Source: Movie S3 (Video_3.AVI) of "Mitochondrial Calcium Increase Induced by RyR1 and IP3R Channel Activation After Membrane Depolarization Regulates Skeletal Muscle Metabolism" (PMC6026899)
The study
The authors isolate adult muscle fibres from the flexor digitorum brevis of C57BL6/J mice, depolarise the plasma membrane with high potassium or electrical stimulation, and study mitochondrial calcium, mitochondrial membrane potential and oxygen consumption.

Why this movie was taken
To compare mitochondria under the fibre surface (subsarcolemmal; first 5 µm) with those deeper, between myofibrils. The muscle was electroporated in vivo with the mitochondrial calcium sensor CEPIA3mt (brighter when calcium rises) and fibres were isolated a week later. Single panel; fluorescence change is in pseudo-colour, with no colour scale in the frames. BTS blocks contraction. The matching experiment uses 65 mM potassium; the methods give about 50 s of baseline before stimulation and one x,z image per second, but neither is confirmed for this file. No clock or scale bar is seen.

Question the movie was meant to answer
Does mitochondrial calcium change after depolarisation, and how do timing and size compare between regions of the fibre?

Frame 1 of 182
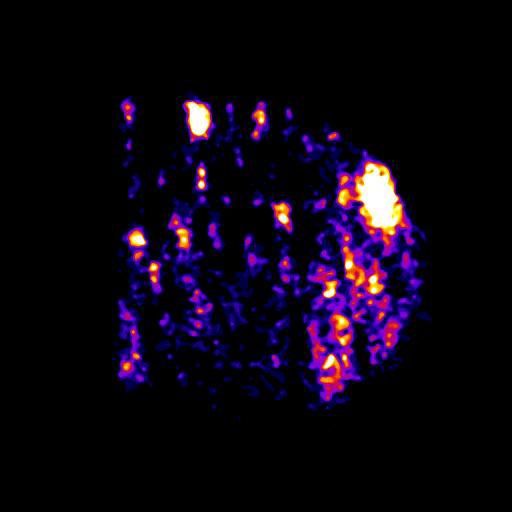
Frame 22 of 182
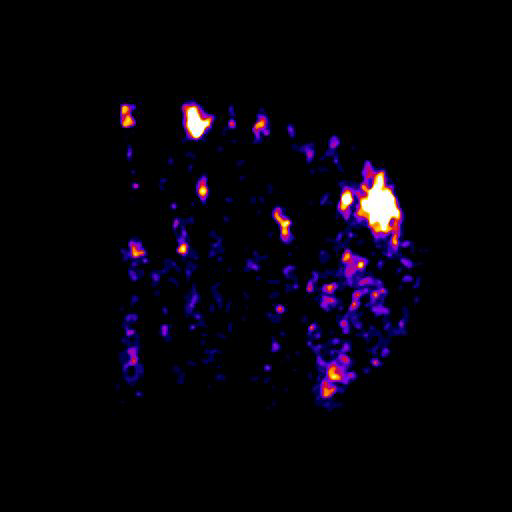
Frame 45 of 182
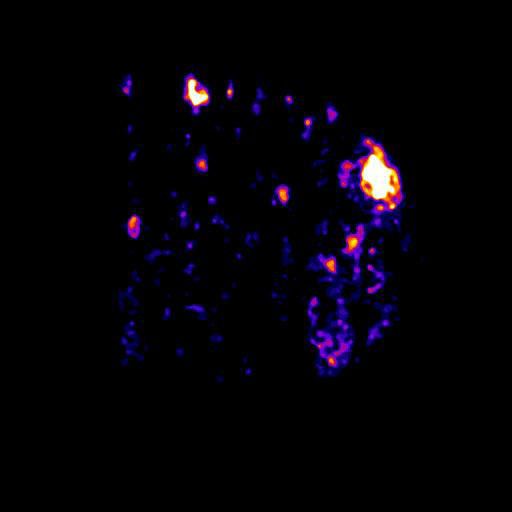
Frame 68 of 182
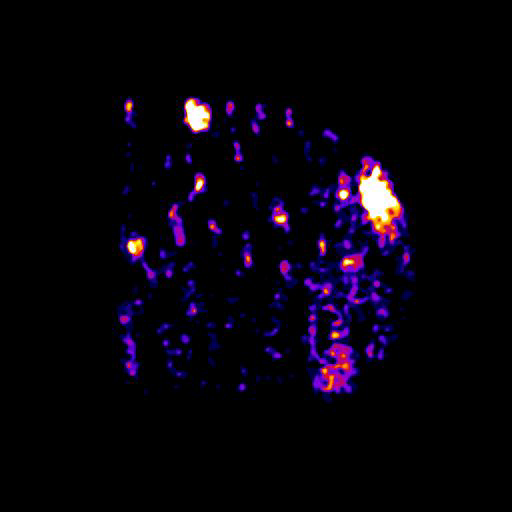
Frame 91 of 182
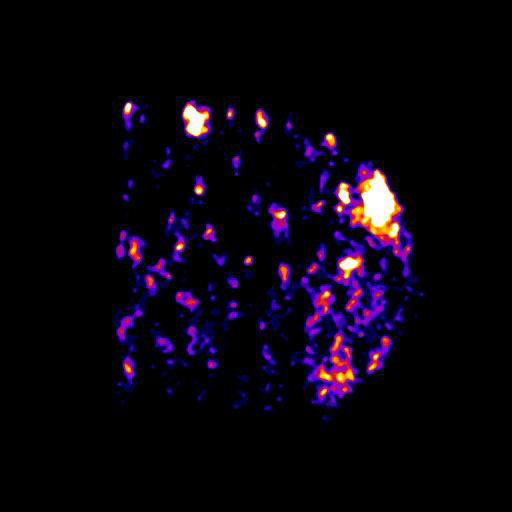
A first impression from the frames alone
Early dimming is fast, but no comparable dimming appears on the plateau. Seen: the signal falls to about half by frame 11 and sinks further to frame 45, yet from about frame 130 to 182 it holds, with only about a tenth lost in some faint groups. Simple irreversible bleaching at the early rate should keep eroding the plateau. Inference: the early loss may be reversible photoswitching of the sensor that depends on its calcium-bound state, a fast-bleaching fraction, matrix calcium falling after handling, or settling of the fibre. Otherwise real calcium gain is still offsetting bleaching and the apparent plateau is a hidden rise. The choice changes both the baseline and the size of the response.

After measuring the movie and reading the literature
Brief start-up dimming, exaggerated by a display floor
In two of four sensor movies the light drops in the first ten or so scans and then slows or settles, probably an imaging effect of the sensor that a dark display cut-off exaggerates here, while slow loss later continues in some parts of the fibre and not in others.

The first reader saw the fibre lose about half its light by frame 11, fade to frame 45, recover, then hold steady. They argued that ordinary bleaching cannot do this, so either the sensor switches, or a hidden calcium rise offsets bleaching.

Untested first: no recording has a dark pause, a resting fibre or a calcium-blind protein, so the cause cannot be settled. And only 2 of 4 sensor movies (S3, S7) show the dimming; S1 and S2 brighten from the start, even in unclipped pixels. They may be trimmed.

The dimming in S3 is real. The section mean falls from 19.1 to 10.3 by frame 11 and about 7 by frame 45: a fast part, time constant 2.2 frames, and a slow slide. The fast part is clear in 5 of 7 blocks and weak in 2. The section jumps in depth at frames 43-45, presumably when potassium arrived.

The plateau is uneven. Over frames 140-182 the whole section loses 2.9%, left interior 15%, centre 24%, while deep right does not clearly change. In units per frame, 3 of 7 blocks lose light as fast as in frames 25-43, 3 of 7 do not fall, and one is too noisy. Black pixels hide part of the early slope, so this is rough.

The best comparison is S7, one other fibre. It drops 15.8% within about ten frames and is near-flat before its rise. The drop is similar across unclipped brightness and depth from the edge. The dye in the same field (S8) does not drop and the fibre does not move. That speaks against settling or focus there. The dimming slows without stimulation, as a dark-state equilibrium or fast-bleaching fraction would, so the missing fast loss later does not require a hidden rise. One remains possible in the blocks that stop falling.

S3 probably looks more dramatic because its display subtracts a floor: a floor of 80-100 turns S7's 16% into 38-42%. But S3's bright patches lose more than that predicts, so S3 also lost more, or its slow slide contributes. That slide, absent from S7, is unresolved.

The paper plots the onset drop in Fig 6A without comment that I found; Fig 5H starts about 15 s before potassium, perhaps cropped. Baseline choice matters: S7's response is 32% or 51%.

Two-phase loss is known for GFP and a cpGFP sensor, though the latter paper says GCaMPs lack it. I rate this an ordinary imaging effect. A scan with a dark pause, at rest and after potassium, would test it.

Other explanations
1. Matrix calcium falling after handling. FOR: the sensor channel alone drops in S7. AGAINST: locked to recording start, over in about 10 s, similar fraction everywhere. About 15% for the fast phase; possible for S3's slow phase.

2. Settling, focus or lamp change. FOR: S3 drifts about 8 px in z before frame 43, alongside its slow phase. AGAINST, for S7 only: no shift, steady TMRE; TMRE uses a different excitation line, so a change in the 488 nm laser alone is not excluded. About 10% for the fast phase; about 40% as contributor to S3's slow phase.

3. Single-exponential irreversible bleaching. AGAINST: two-phase fit in S3; baseline in S7 stops falling. Under 3%.

4. Real calcium gain hiding bleaching on the plateau. FOR: 3 of 7 S3 blocks fall before K+ and not in frames 140-182. AGAINST: 3 of 7 fall as fast as before, deep right falls in frames 130-156, and S7 shows no slow bleaching before K+ to hide yet fades 0.08%/frame on its plateau. Clipping and drift may also shape the rising blocks. About 25% as a contributor in some regions.

5. Calcium-dependent photoswitching. Untested: brightness mixes expression with calcium. About 10%.

6. All display artefact. A fixed floor cannot create a time course; it only exaggerates one, and S7 drops with few black pixels.

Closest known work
Nearest: PMC4169462 (opened). H2B-GFP under time-lapse confocal imaging decays in two phases; the fast one is entry into a transient dark state reaching equilibrium, the slow one irreversible bleaching, citing Sinnecker 2005 (not opened). Same: two-phase shape, seconds scale. Different: GFP fusion, no calcium sensor, switching tested there and not here. Left as new: only that a similar onset loss is seen in 2 of 4 CEPIA3mt movies of muscle.

PMC5987426 (opened): cpGFP voltage sensors lose about 2/3 in under 1 s of blue light, then sit near-steady and recover in the dark in about 1 min. Same: fast loss then stable level. Different: voltage sensor, larger, faster; says GCaMPs do not show fast photoswitching, which counts against simple transfer to CEPIA.

PMC7029041 (opened by word search): CEPIA imaging with bleaching corrected by a linear or exponential fit to the pre-stimulus trace. Same: CEPIA family, confocal, 1-3 s frames. Different: mainly red sensors; the passages found describe no two-phase loss. Inference: extending S3's early fit would overcorrect.

PMC4575167 (abstract only): blue-green light converts GCaMP from green to red, another possible loss route.

No paper on fast onset dimming of CEPIA3mt was found in checks.

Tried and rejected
Repeated or spliced frames: no duplicates; the discontinuity at 43-45 is a z shift. Single-exponential fits to small patches gave unstable constants. Retention v brightness did not give a clean floor: S3 bright patches lose more than a floored S7 predicts, so the floor's size is inferred. Brightness-matched plateau bins were uneven and affected by outline drift. S1 clipping as the reason for its missing dip was tested on unclipped pixels: still no dip. My first statement that plateau loss was seen in left and centre was widened to a 7-block count, which adds the top row for it and the right strip and big cluster against it. Percent comparison of early and plateau rates was dropped because the floor inflates dim signals; units per frame are also biased, since black pixels hide part of the early slope.

